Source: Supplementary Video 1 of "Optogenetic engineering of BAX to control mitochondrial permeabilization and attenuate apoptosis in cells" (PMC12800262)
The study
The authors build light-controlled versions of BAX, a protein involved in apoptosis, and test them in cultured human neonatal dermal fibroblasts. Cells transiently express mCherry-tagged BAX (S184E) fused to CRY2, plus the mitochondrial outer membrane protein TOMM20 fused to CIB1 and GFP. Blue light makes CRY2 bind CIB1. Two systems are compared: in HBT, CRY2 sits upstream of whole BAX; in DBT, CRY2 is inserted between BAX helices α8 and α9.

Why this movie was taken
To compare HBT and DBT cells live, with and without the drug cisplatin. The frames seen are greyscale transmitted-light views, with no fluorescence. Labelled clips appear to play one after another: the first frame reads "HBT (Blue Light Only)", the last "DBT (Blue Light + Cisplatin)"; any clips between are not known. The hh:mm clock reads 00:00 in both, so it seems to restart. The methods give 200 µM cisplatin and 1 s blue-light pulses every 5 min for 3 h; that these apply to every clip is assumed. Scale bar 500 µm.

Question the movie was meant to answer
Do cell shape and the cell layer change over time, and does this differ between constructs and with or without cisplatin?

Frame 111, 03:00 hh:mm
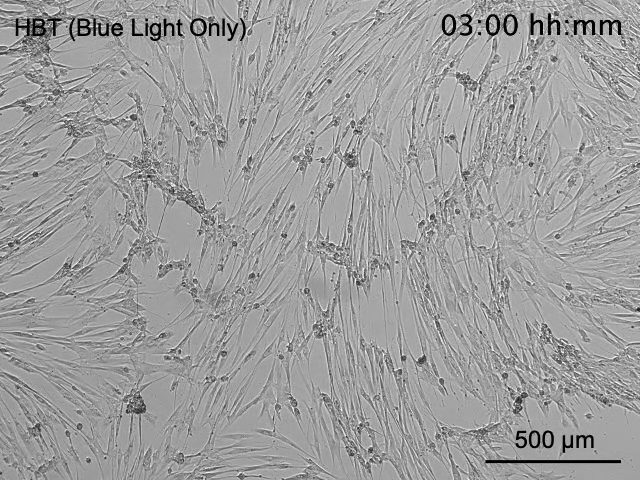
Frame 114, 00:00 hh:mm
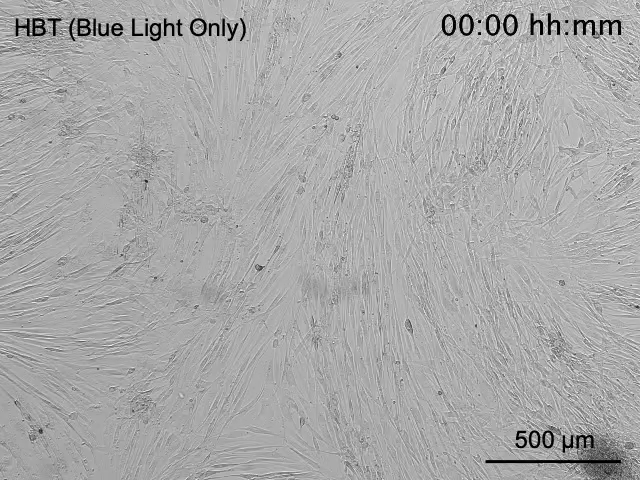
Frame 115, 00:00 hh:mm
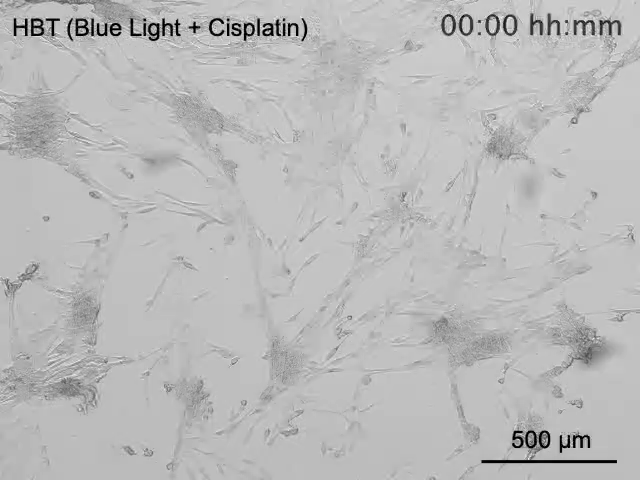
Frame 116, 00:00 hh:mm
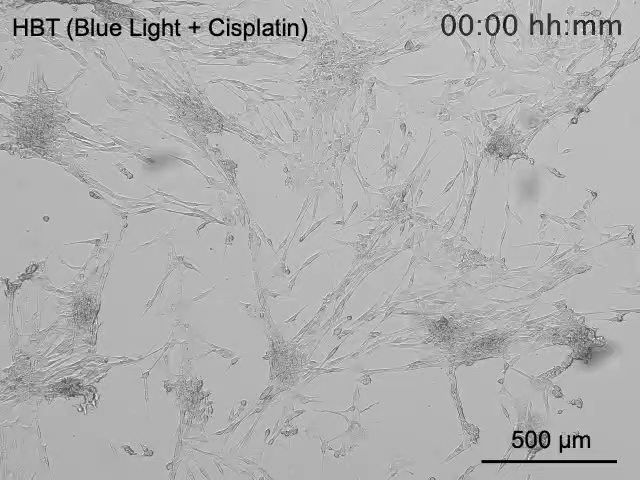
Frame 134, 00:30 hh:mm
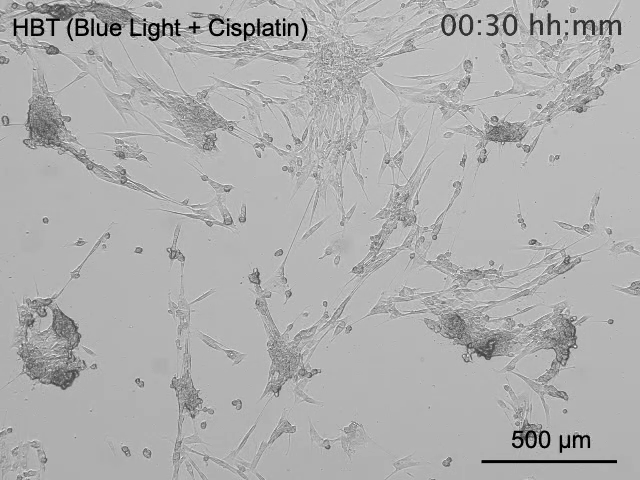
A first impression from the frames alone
Network failure is front-loaded, with major retraction in the first 5-15 minutes. Seen: between 00:00 and 00:15 cords thin or part, the lower-left mesh draws into a compact ring-like island and spread cells round up. The later losses are spread over hours. Known: CRY2-CIB1 recruitment takes seconds, but pore formation, caspase activation and adhesion loss usually take longer, and cisplatin signalling through transcription takes hours. Inference: the cells were already primed at the start (mitochondria near threshold, or adhesions weakened), or the start of imaging itself (handling, medium, temperature, first pulse) triggered release of stored tension. If light did trigger it, this is an unusually short path from BAX recruitment to mechanical failure.

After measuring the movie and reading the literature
Already torn cell layer recoils, then slows
In the single clip (1 of 3) where the cell layer falls apart, the layer is already torn in the first frame and changes fastest in the first half hour, much as a stretched fibroblast sheet does after coming loose; the clip cannot show whether light, drug or handling set it off.

What is missing comes first: no frames before light, no live dark or drug-only arm, no replicate, and no stated delay from cisplatin to the first frame. The cause is therefore untested.

In 1 of 3 clips, HBT + cisplatin, a fibroblast layer falls apart, and change is concentrated early. Of 32 tiles, 25 change more than twice as fast in the first half hour as later, or 22 with a focus-tolerant filter. Change per 5 min starts at 0.37, against 0.11-0.12 in the other clips, and heavy simulated blur gives at most 0.08. The lower-left mesh halves by 30 min. One cord is whole at 00:05 and parted at 00:10, its ends about 430 um apart by eye.

The claim of 5-15 min is too sharp. Only 6-10 of 21-27 tiles that lost area had lost half by 15 min, depending on threshold. The named vertical cord lasts to about 00:40, isolated rounding comes after 30 min, and one large patch holds for an hour. Flow peaks in the third interval, not the first. DBT also changes more in its first half hour in 14-19 of 32 tiles, at much smaller size.

The layer is already torn at 00:00, with clumps, loose ends and drifting debris; the other two start full. HBT cells kept dark without drug also form a full layer (Supplementary Fig. 7). I infer a layer under tension that had begun to come loose, seen partway through recoil. Tension was not measured, and recoil rests on one cord and one mesh. Fibroblast layers are known to peel in 5-25 min, including after shaking or medium change, and released skin-fibroblast sheets nearly stop by 30 min. What remains new is only the setting.

A light effect is not excluded. The paper's fixed cells show more cleaved caspase-3 and less cytochrome c in HBT after about 10 min of light with drug, and no such difference in the dark. Yet tearing precedes the first frame, and HBT under light alone opens only slowly.

The paper reports progressive disruption; Fig. 5k skips from 0 to 45 min, and its HBT cells are clumped at 0 min. The useful caution is that these three clips begin from unequal layers, so the video alone cannot carry the comparison of constructs or drug.

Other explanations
Shares are for the main driver of the early fast phase; handling and prior toxicity may have caused the tearing itself. 
1. First blue pulse drives the collapse through BAX: about 0.15. For: complexes form about 83 s after light onset; in fixed cisplatin-treated cells, about 10 min light raises cleaved caspase-3 and lowers cytochrome c in HBT (Fig. 5c, i), with no such differences in the dark (Supplementary Figs 18, 21); 2 of 5 lit HBT cells shown are compact (Supplementary Fig. 20). Against: tearing precedes frame 1 and HBT light-only shows no early collapse. By aspect ratio, cytochrome c did not differ between control and HBT (p = 0.8716). 
2. Cisplatin toxicity before imaging, still progressing: about 0.15. For: open layer at start. Against: DBT + cisplatin is confluent at 0 and 3 h, unless DBT protects or timing differed. 
3. Handling on a weakened layer is a trigger compatible with the leading explanation, not a separate driver: floating debris and a small early excess in all 3 clips favour it; the other 2 layers not peeling weighs against handling alone. Chance it contributed about 0.5. 
4. Poor layer from transfection toxicity or density: about 0.07; the authors name transfection toxicity as a limitation. 
5. Focus or display artefact as main cause: below 0.03. It contributes to the early excess but cannot part a cord.

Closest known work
Nearest: PMC13274700 (opened). Dense NIH-3T3 layers detach spontaneously or after shaking or medium change, peel from edges in 5-25 min, stall at pinned points and contract. Same: time scale, edge peeling, held points. Differs: mouse cells on PDMS, no drug or optogenetics. Left as new: only the setting, an undescribed fast phase in one opto-BAX + cisplatin clip. 
PMC3724772 (opened): human skin fibroblast sheets contract strongly and nearly stop by about 30 min. Differs: deliberate release from a thermoresponsive dish. 
PMC10008632 (opened): smooth-muscle sheets tear by contractility (stretching time about 500 s), then round into clusters. Same order of events; differs in cell type and no death stimulus. 
PMC10165398 (opened): partial adhesion loss drives ROCK-dependent rounding within about 15 min in HeLa. Differs: single cells, Accutase. 
PMC12017856 (opened): light-controlled LOV2-BAX ruptures mitochondria; cites Hughes 2015 and Godwin 2019 on light-triggered apoptosis, which I could not find in the open search and did not read. Differs: no sheet mechanics in the passages read. 
PMC10754905 (opened): CRY2-CIB1 caspase-8; no collapse kinetics in the passages read.

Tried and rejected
Focus, drift, splice and duplicate frames as full explanations: rejected by simulated blur and a focus-tolerant filter. My own earlier statement that the rate falls from the first interval with no lag: withdrawn, because flow peaks in interval three and strict area loss starts slowly. My argument that untransfected cells would be present: dropped, as transfection rate is unknown. Coverage in the two confluent clips: saturated, uninformative. Flow underestimates large jumps. Round-object count: crude. Rapid cisplatin loss of adhesion: one search, no direct precedent. Literature on timing of light-driven BAX collapse: no sheet-level result found. Effect of each pulse: untestable, since images and pulses share the 5-min interval.

